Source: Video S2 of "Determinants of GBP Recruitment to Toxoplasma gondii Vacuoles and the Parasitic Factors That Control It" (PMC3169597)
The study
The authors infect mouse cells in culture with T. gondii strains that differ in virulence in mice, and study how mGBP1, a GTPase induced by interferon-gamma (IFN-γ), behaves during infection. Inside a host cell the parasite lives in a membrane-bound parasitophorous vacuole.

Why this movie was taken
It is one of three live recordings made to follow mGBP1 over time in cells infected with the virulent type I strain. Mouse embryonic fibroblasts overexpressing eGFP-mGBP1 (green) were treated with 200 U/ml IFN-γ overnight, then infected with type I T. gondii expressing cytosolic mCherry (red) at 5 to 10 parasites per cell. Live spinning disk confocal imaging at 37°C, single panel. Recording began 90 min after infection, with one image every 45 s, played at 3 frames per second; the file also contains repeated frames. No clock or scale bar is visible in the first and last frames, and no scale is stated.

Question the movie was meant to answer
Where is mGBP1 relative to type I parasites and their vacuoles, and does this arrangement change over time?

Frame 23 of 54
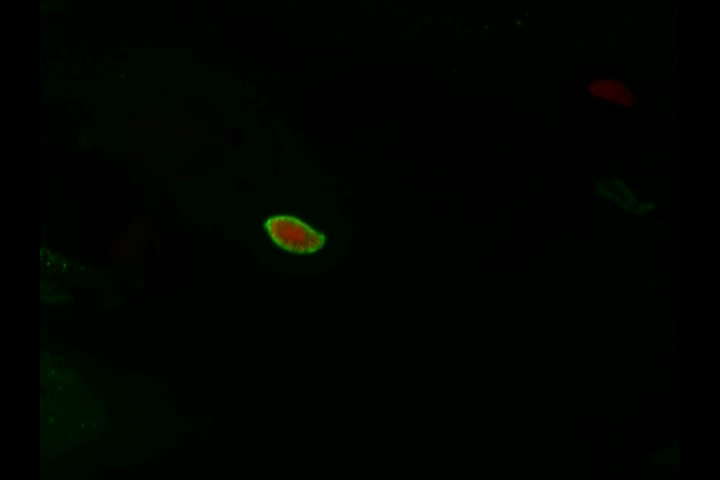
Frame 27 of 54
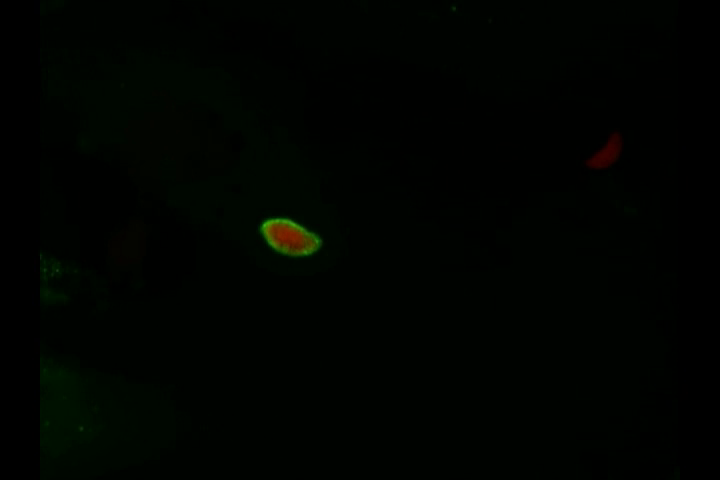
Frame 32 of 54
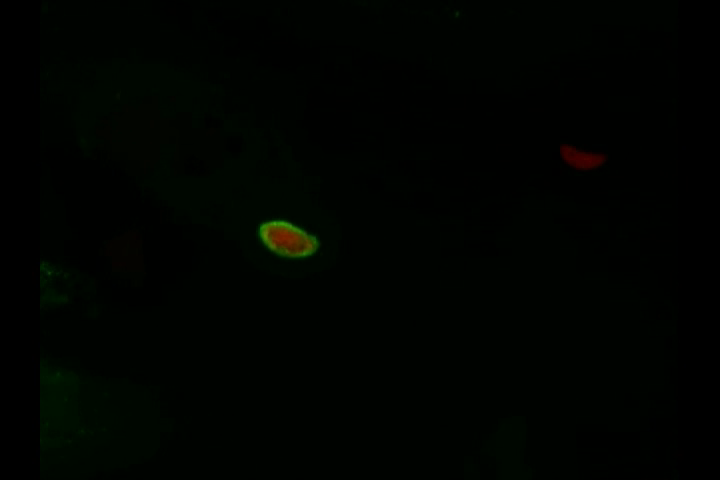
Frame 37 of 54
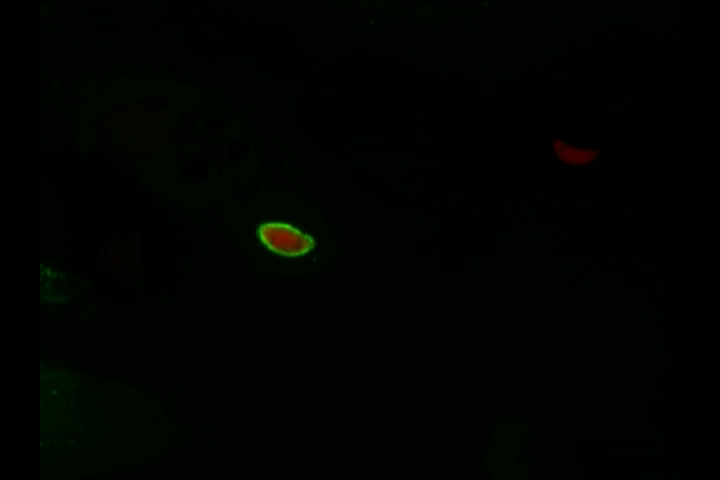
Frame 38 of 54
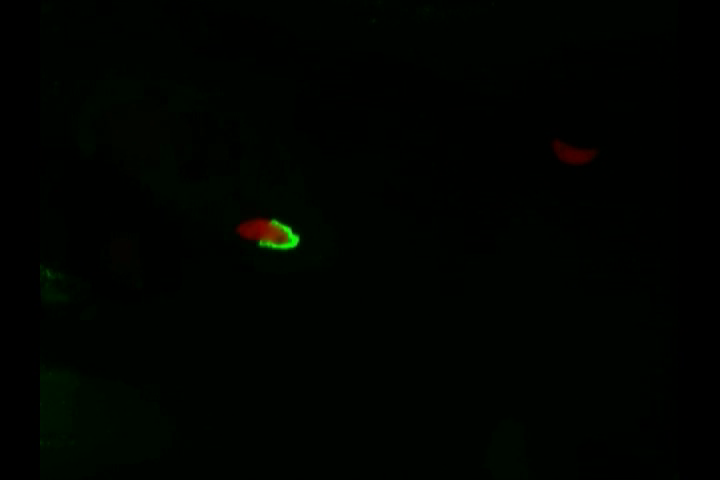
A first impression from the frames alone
The coat appears to shorten from the rear while its open edge stays where the front pole was. Seen: between frames 37 and 38 the open edge of the mGBP1 cup lies almost where the front pole of the closed coat was. The closed rear end has moved forward by about a quarter of a body length, and the cup is brighter. If the vacuole membrane had simply burst and recoiled, its edge should have moved rearward. Inference: the coat's rear may stick to the parasite's posterior and be pulled forward, while the opening is held in place by host cytoskeleton, neighbouring membrane or a tight ring around the parasite. The coat would then be compressed like a concertina, which would explain its brightening without new recruitment. This refines note 10, which favoured retraction. It rests on one 45 s step in one optical section.

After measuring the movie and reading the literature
Torn vacuole coat rides out on the parasite's tail
In one of four coat-loss events seen across three movies, a Toxoplasma parasite broke out of its immune-protein-coated vacuole with the torn coat shrunk into a cup that stayed close to its trailing end and travelled with it, but the cup's open edge was not held in place.

Limits first: the reading rests on one of four coat-loss events, without a membrane marker, an actin marker, z-stacks or frames faster than 45 s. Attachment and any ring are therefore untested.

Mouse cells coat Toxoplasma vacuoles with the guanylate-binding protein mGBP1, yet virulent parasites sometimes break out. Does the coat's rear get pulled forward while its opening stays fixed?

Half of that holds. Between frames 37 and 38 the background and the second parasite move by no more than about 1 pixel. In that step the coat's closed rear advances about 14 pixels, a quarter of its length, and the coat shortens from 59 to 39 pixels. The rear stays 1-7 pixels behind the parasite's trailing edge from frame 37 to 43. In Video S1, where the coat is left behind, the corresponding gap jumps from 14 to 48 and then 77 pixels, so the measurement can see detachment. The walls brighten about 1.5-fold, as shortening predicts, and the rear pole about twofold. Total signal changes by -10% to +10% depending on background and bleed-through settings, so no new recruitment is needed, though a little is not excluded.

The fixed opening does not hold. Along the coat's axis the lips slip rearward by 5 and 9 pixels, well beyond the 0.6-pixel jitter, and by frame 39 lie 4-9 pixels ahead of the old pole. The lower lip only looks stationary because its horizontal coordinate matches the old pole's. The coat's signal centre moves less than 2 pixels in the first step. By the first reader's own criterion, rearward recoil is present.

Some measurements go the other way. The rear moves further than the lips, so loose restraint at the opening remains possible. At the highest hard threshold the centre moves 5 pixels rearward. The remnant loses 69% of its signal by frame 39, so little of the coat is carried far.

The simplest account is a coat that tears at the leading pole, recoils, and stays attached or closely apposed to the parasite's rear. It is not general: in the same movie a second parasite leaves a full-length sleeve, in Video S1 the coat stays put, and in Video S3 it peels slowly beside a nearly still parasite.

The source paper reports escape and stripping within minutes, without geometry. The nearest paper opened describes Irga6-coated vacuoles whose single breach widens until the coat gathers at one pole, the parasite then dying. What remains new is one leaving parasite carrying the remnant on its tail.

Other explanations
1. Opening held by host cytoskeleton or a tight ring, rear pulled forward. For: rear moves further than the lips; signal roughly conserved. Against: lips move both ways, no neck in the parasite at the lip (width 20-25 px there). x1.5 wall brightening fits this and recoil equally. A loose or sliding restraint is not excluded. About 12%.
2. Pure recoil with no link to the parasite. For: lips recoil, centroid almost still. Against: rear goes 14 then about 34 px forward with the parasite. About 13%.
3. Tilt or focus change. Against: drift 0-1 px, parasite not foreshortened (51 px, then 48-60 depending on green bleed). For: single section, and the parasite turns 19->10->2 degrees in plane. About 7%.
4. New mGBP1 recruitment. Total changes -10% to +10% depending on settings, so not needed but a small contribution is possible. About 3%.
Side note: the signal lost at 38->39 coincides with more dim green across the host (coat -70k, haze about +95k); release into the cytosol or host collapse, and video compression makes the haze sum unreliable.

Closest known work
Nearest: PMC2629126 (opened). Irga6-EGFP-coated vacuoles of type II T. gondii breach at one point, the breach widens over about 5 min until Irga6 is 'accumulated at one pole of the organism', and membrane tension is inferred. Same: single breach, coat gathered at one pole. Differs: the parasite stays and dies; what is left as new is a type I parasite moving off with the gathered remnant on its tail, in one event.
PMC3169597 (opened; source): the event itself as escape/stripping, no geometry.
PMC10973475 (opened by keyword): GBP2-positive parasites egress or shed GBP2 when iNOS is inhibited; a supplementary movie of shedding exists there that I could not see, so tail carriage may be shown in it.
PMC4786432 (opened by keyword): mGBP2 vacuole rounds up, disrupts, mGBP2 reaches the parasite membrane.
PMC6372287 (opened by keyword): apico-basal actin flux and bead capping at the basal pole; a possible motor, untested here.
PMC6893294 (not opened; abstract opening only): ring-like junction with constriction at invasion.
Searches in checks returned no paper describing this geometry in title or abstract opening.

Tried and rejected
Drift at 37->38: rejected. Recruitment as needed for brightening: rejected, small amount still possible. Neck at the lip as sign of a ring: none in frame 38; S1 frame 50 shows a necked parasite, but the neck is ahead of the remaining coat and a similar one recurs in frame 56 far from it. Brightness as a test between concertina and recoil: does not discriminate. Tail carriage as a general rule: rejected, 1 of 4. First registration run failed on a software argument. First crop of the second vacuole cut its left end and was redone.

